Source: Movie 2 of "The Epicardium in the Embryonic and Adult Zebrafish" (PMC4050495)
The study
The authors review how the epicardium, the outer mesothelial layer of the heart, forms in zebrafish from precursor cells of the proepicardium, and compare wt1 reporter lines as tools for following these cells in development and after adult heart injury.

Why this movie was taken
It is part of the in vivo description of the enhancer trap line Epi:GFP. GFP (green) is under the control of wt1a regulatory elements; wt1a is one of the first genes expressed in proepicardial cells. The same cassette carries RFP under cardiac actin control, so the red is probably this myocardial reporter. The grey appears to be transmitted light. Single panel; V, ventricle; At, atrium. A yellow circle marks a region of interest; its meaning is not explained. The last frame is labelled "+ 16 min"; the first has no clock. Age, frame interval and scale are not given, and the file has no descriptive caption.

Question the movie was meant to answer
Where is the GFP reporter seen around the living heart, and is its signal constant or variable over the filming period?

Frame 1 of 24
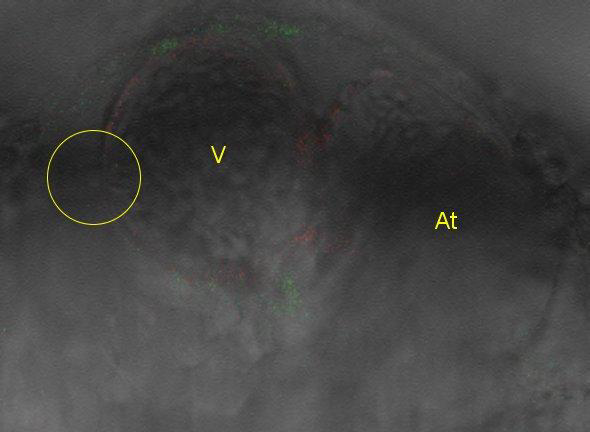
The living zebrafish heart lies in a fluid-filled pericardial cavity, its ventricle joined to the atrium at the atrioventricular canal. From other zebrafish work, the epicardium does not come from the heart tube itself: proepicardial cells arise from the pericardial mesothelium, near the canal and the venous pole, and reach the myocardium by direct contact or by floating in pericardial fluid stirred by the heartbeat. Epi:GFP marks cells in which wt1a regulatory elements are, or recently were, active, and the probable cardiac actin RFP outlines the muscle those cells will cover. The movie asks where these cells sit and whether their signal holds steady. Because GFP is long-lived, a change within minutes would more likely reflect cell movement or a shift in focus than new transcription.

At the start, the myocardium forms a thin RFP-positive wall around the ventricle, with more signal toward the atrioventricular junction. The GFP-positive cells make no continuous sheet. They lie in patches outside the muscle arc, probably in pericardial mesothelium, and in a cluster at the ventricle's opposite side, toward the atrium, which could be proepicardial. The circled ventricular margin is almost free of GFP. Weak, grainy signal and cardiac motion prevent counting cells, so absence here is not proof of no epicardium.

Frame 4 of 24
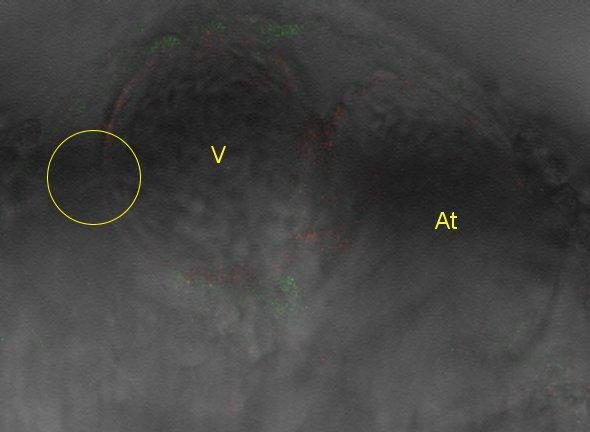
The ventricle is beating, and the frames catch it at different phases of its cycle. Its RFP-positive wall is drawn far inward and buckled, then rounder but still small, and finally relaxed again, almost matching the start. The intervening frames may belong to different beats, so they cannot give the contraction speed.

This motion helps sort the GFP-positive cells. When the myocardium pulls away, the two patches over the ventricle's outer curve stay put, which strengthens the reading that they are pericardial mesothelium. The cluster near the atrioventricular junction also stays outside the muscle. It brightens markedly when the wall is buckled and then fades, which fits tissue moving into focus better than a burst of wt1a-driven transcription.

With the ventricle small and rounded, one GFP-positive patch abuts its outer wall on the cluster's side. It could be an attached epicardial cell or merely neighbouring tissue. The circle takes in both the ventricular margin and the pericardial space beside it. When the wall withdraws, that space is open to view and still shows no obvious GFP.

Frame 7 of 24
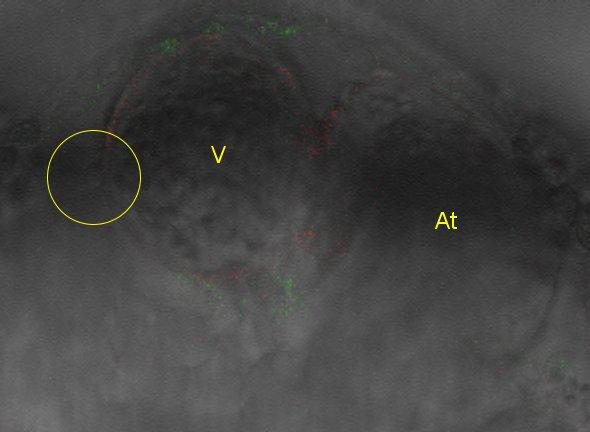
The ventricle goes through the same sequence again: relaxed, flattened with a buckled wall, small and rounded, then relaxed. Because similar poses recur, probably sampled from different beats, the GFP signal can be compared at matched phases. The cluster near the atrioventricular junction again brightens several-fold in the flattened pose and fades on relaxation, so the variation follows heart motion, too fast and reversible for GFP synthesis and loss.

The GFP-positive patch on the ventricular wall returns in the rounded pose, lying where the relaxed ventricle's interior will be. Stationary pericardium in this plane could not occupy that spot, so the cell probably rides on the myocardium, as an attached epicardial cell would. Its absence from the flattened pose suggests it leaves the focal plane.

Two patches over the outer curve persist throughout, as pericardial cells should, but a third beside them is clear only in relaxation, so my earlier pericardial reading may not cover every patch there. The circled wall and the space beside it still lack clear GFP.

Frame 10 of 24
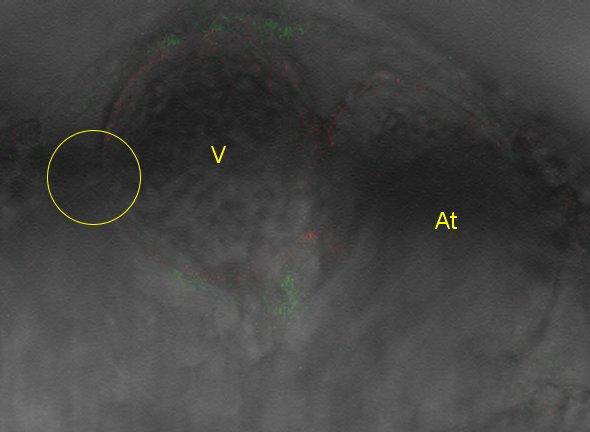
The ventricle repeats its sequence a third time, flattening, rounding up and relaxing, with no lasting change in where wt1a-reporter cells lie. In the flattened pose, an RFP-positive strand, probably atrioventricular canal muscle, stretches toward the GFP cluster, which brightens there again. This supports a proepicardial position beside the canal; in other zebrafish work, cells there form a bridge to the myocardium (PMC4048602).

The wall-associated patch reappears on the rounded ventricle. On relaxation, a fainter GFP streak lies farther out along the expanded wall. It may be the same attached cell carried outward, but stationary tissue pressed against the wall is an alternative, because separate GFP lies nearby during contraction.

The outer-curve patches do not all behave alike. The one nearest the atrium stays clear throughout. The middle one is nearly lost in the flattened pose but is clear in the rounded one, so its flicker does not simply follow the wall's withdrawal. The patch farthest from the atrium is clear only on relaxation, so it may be epicardial, or pericardium that the beat moves out of focus. The circled wall and adjoining space still lack clear GFP.

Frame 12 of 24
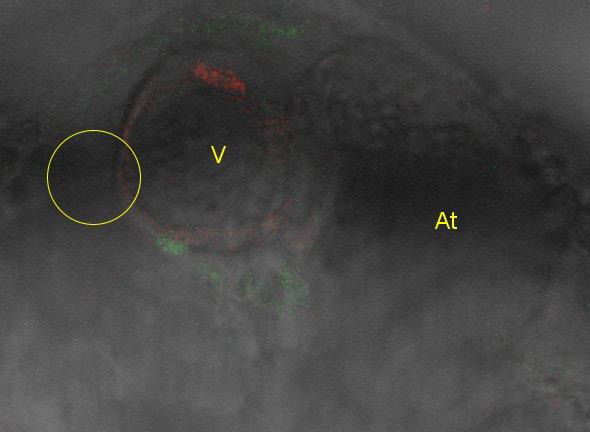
The ventricle flattens for a fourth time and is then caught small and rounded. In the flattened pose, the atrium seems to spread into the vacated space, consistent with the two chambers filling in alternation.

The wt1a-reporter patch again lies directly against the outside of the RFP-positive wall in the rounded pose, the layer order expected of an attached epicardial cell. A second, separate GFP patch nearby holds almost the same position while the wall swings from buckled to rounded, so it is probably not fixed to that muscle. This still patch lies nearer the atrium than the centre of the streak seen on the relaxed wall at frame 10, so it is unlikely to account for all of that signal. The attached cell carried outward remains the better explanation of the streak.

The canal-side cluster is compact and bright in the flattened pose, then dimmer and more open, as if several cells surround a gap. Tissue tilting through focus explains this better than changing wt1a activity. The circle still shows no clear GFP, although the rounded ventricle leaves most of its pericardial space open.

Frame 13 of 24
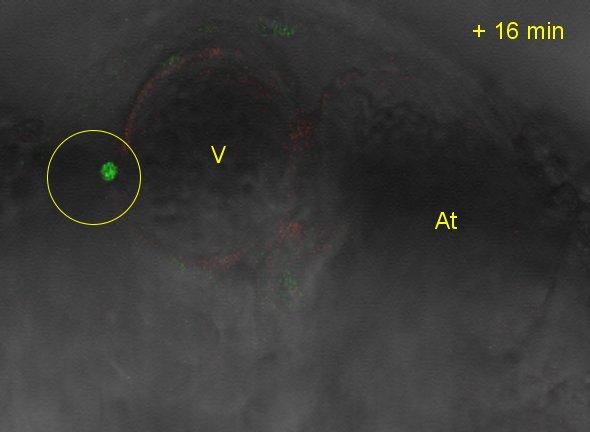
A rounded, strongly GFP-positive cell, or a tight group of cells, now lies in the pericardial space beside the ventricle, inside the circle, which probably marks where to look for it. The "+ 16 min" label marks a jump in time here, so the arrival itself was not recorded. The ventricle is less expanded than in the relaxed poses before the jump, whose wall reached this spot. The fairer comparison is with the earlier rounded poses, which left the spot open just outside the muscle and showed no GFP there. Building that much GFP there within 16 minutes is unlikely, and the object's compact, round form differs from the flat patches. It is more likely a wt1a-reporter proepicardial cell or cluster that came from elsewhere. In other zebrafish work, such cells are released into the pericardial cavity and can attach to the myocardium (PMC4048602).

The RFP-positive wall is faint beside it and a gap much narrower than the cell seems to remain, so attachment is unproven; a cell moving in from another focal plane is also possible. The outer-curve patches and canal-side cluster keep their places but are weaker. Transmitted light is also dimmer after the jump and the pose differs, so changed focus or imaging conditions explain the weakening better than loss of reporter.

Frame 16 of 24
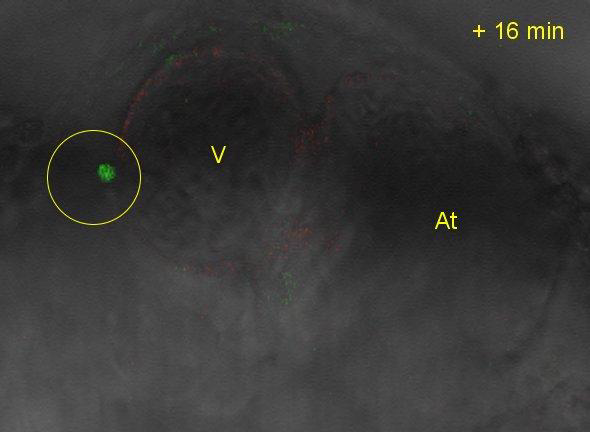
The GFP-positive round cell or cell group moves through the imaging plane as the heart beats. It is gone when the ventricle is fully expanded and its RFP-positive wall runs across the circle, through the cell's former place. It is still missing when the ventricle contracts and vacates that space, then returns close to its former place in a nearly matching pose. A stationary pericardial cell should have been visible in the emptied space. The cell could be tethered to the heart out of plane, or floating and driven back and forth by pericardial fluid, as described for proepicardial cells in other zebrafish work. The narrow gap beside the muscle leaves attachment unproven.

The heart is now sampled at phases not caught before the jump: the expanded profile is slightly larger, and the rounded one clearly smaller, with RFP all around its wall. The wt1a-reporter patch again lies on the outside of that contracted wall and sits farther inward than before, keeping to the muscle as an attached epicardial cell should. The canal-side cluster is somewhat brighter in the expanded pose than in the other two, so its signal still varies with tissue movement.

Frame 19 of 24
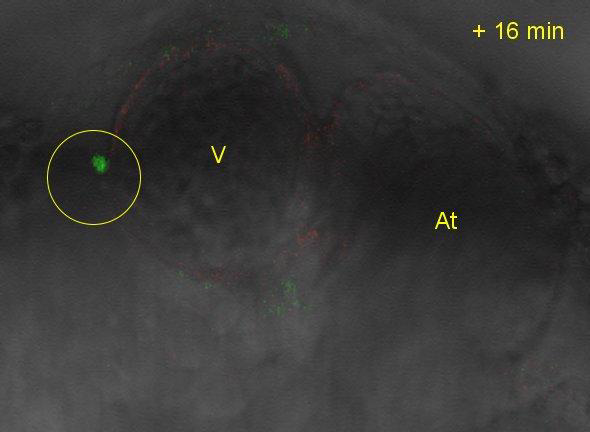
The round wt1a-reporter cell or cell group now follows a repeating cycle. It is absent from the circle when the ventricle flattens and when it rounds up, then returns with relaxation. In this fuller relaxation, both the RFP-positive wall and the cell sit slightly farther out, the cell by about half its own width, so its position is coupled to the heart. A tether out of plane would do this, but so would pericardial fluid pushed back and forth; the gap beside the muscle still leaves attachment unproven. The relaxed pose now closely resembles those before the 16-minute jump, in which the circle was repeatedly empty. At matched phase, the cell's presence is therefore good evidence of a lasting change, although drift in focus remains possible.

The outer-curve, wall-associated and canal-side GFP tissues recur, the outer-curve ones weaker than before the jump. The canal-side cluster again brightens only as the ventricle flattens. Here the rounded ventricle has a smaller profile than the flattened one, but a single plane cannot say which holds less blood.

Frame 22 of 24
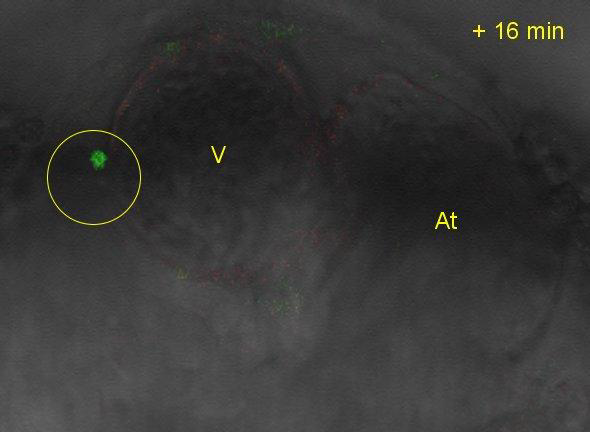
The round wt1a-reporter cell or cell group returns with ventricular relaxation for a fourth time, after being absent from both the flattened and rounded phases. It comes back within a fraction of its own width of the last position, at a similar distance from the RFP-positive wall. Successive relaxed frames since the jump show the ventricle slightly larger each time, and the cell has moved outward in step. Its small shifts therefore follow the phase of the beat rather than random drift. Either a tether out of plane holds it or pericardial fluid carries it around a repeatable path. The gap to the muscle remains, so this view shows no settled epicardial cell there.

The wall-associated patch again sits outside the rounded myocardium. Since frame 15 the rounded profile has also become larger, and the patch has moved outward with the wall at an almost constant distance from it. This is strong support for an attached cell riding the muscle. On relaxation, a faint GFP spot lies outward from it, at the expanded wall, where such a cell should be carried. The canal-side cluster still brightens only with the beat.

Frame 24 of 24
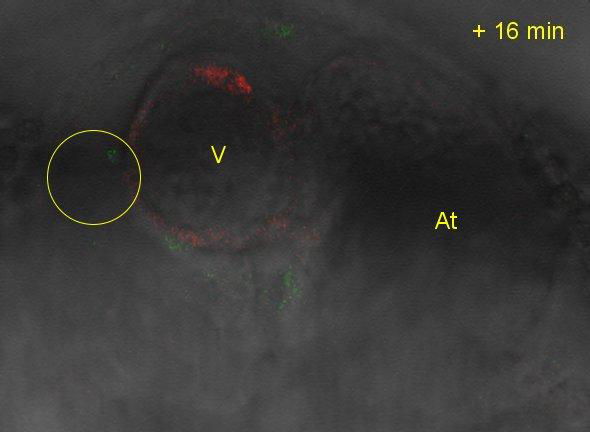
The wt1a-reporter cell or cell group beside the ventricle now seems to follow the heart wall inward. It is missing while the ventricle is flattened, but in the rounded pose a small, faint, ring-like GFP profile lies closer to the ventricle than the relaxed-phase cell did. The RFP-positive wall has withdrawn by a similar amount, so the gap is roughly kept. This is probably the same cell cut near its edge by the focal plane. The ventricle is larger here than in rounded frames 15, 18 and 21, which showed no such signal, so this pose lies nearer relaxation. The cell thus seems to cross the plane during one continuous part of the beat, faint at this edge of it and bright in the relaxed poses. Such phase-locked movement fits a tether out of plane, but pericardial fluid drawn along with the wall could also do it.

The wall-associated patch is again on the outside of the muscle, farther out with the larger ventricle, but much fainter than in earlier rounded frames, probably partly out of focus. The canal-side cluster brightens then dims. Overall, the wt1a-reporter tissues keep their arrangement and flicker with the beat; the circled cell, seen only after the 16-minute gap, is the clearest lasting change, and whether it later attaches is not shown.

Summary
The beating ventricle carries, stretches and stirs the tissues from which the epicardium forms. In other zebrafish work, proepicardial cells arise from pericardial mesothelium and reach the myocardium by contact or through the pericardial space (PMC4048602, PMC6633599). Here, before the time jump (frames 1–12), the ventricle repeats three almost unchanging poses: relaxed, flattened and rounded. The wt1a-reporter cells form separate patches: over the outer curve, probably mostly pericardium; in a cluster near the atrioventricular canal, possibly proepicardium; and in one patch that hugs the outside of the rounded muscle, probably an attached epicardial cell. After the "+ 16 min" jump (frames 13–24), these populations remain, and a round, bright wt1a-reporter cell or tight group lies beside the ventricle. The sampled poses now slip gradually, and sorted by likeness the twelve frames make one smooth beat. The cell is in view during one continuous part of it, from the largest rounded pose (24, faint) through the relaxed ones (13, 16, 19, 22). It shifts with the wall. A narrow gap to the muscle stays open, so attachment is not seen. Its appearance fell within the unrecorded interval.

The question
The movie answers this partly. Frames 1, 7, 12, 15 and 18 place wt1a-reporter signal outside the myocardium: along the outer curve, near the canal and, most clearly in the rounded frames 12, 15 and 18, against the ventricular wall. Signal varies strongly within a beat, but each place recurs at matching phases, so most flicker probably comes from tissue crossing the focal plane. The canal-side cluster, for example, is several times brighter whenever the ventricle is flattened, equally so before and after the jump. The outer-curve patches are weaker after it, and several tissues are fainter in frame 24 than in frame 12, which changed focus or imaging conditions could explain. The clearest lasting change is the circled cell: missing in relaxed frames 1, 4, 7 and 10, but bright in the closely matched frames 19 and 22. This looks like relocation rather than new wt1a-driven expression, though focal drift is possible. The frames cannot show reporter activation, the cell's origin or complete epicardial coverage.

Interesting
First, the circled cell keeps roughly the same distance from the wall as both move (frames 13, 16, 19, 22, 24). A tether, perhaps a thin process or matrix, or repeatable fluid flow could do this. I am fairly sure of the coupling, not its cause. Fast volumetric imaging with a membrane label and tracer beads, then briefly stopping the heart, would separate these.

Second, the wall-associated patch rides the muscle: it moves outward in step with the wall as the rounded ventricle becomes larger (frames 15, 18, 21, 24), while a neighbouring GFP patch stays still. An early epicardial cell may have to stretch with each beat. I am fairly confident of the attachment, less so of the stretching, because the cell is faint on the relaxed wall. Photoconverting that one cell and tracking it through gated beats would test this.

Third, RFP becomes concentrated in one part of the outer-curve wall in some rounded poses (frames 3, 6, 9, 12, 21, 24), but is spread around the wall in the smallest ones (15, 18). If local muscle thickening were the cause, it should probably be strongest when the ventricle is smallest, so a piece of wall moving into focus is the better guess. My confidence is low; whole-ventricle imaging of membrane-labelled cardiomyocytes at known phases would decide.

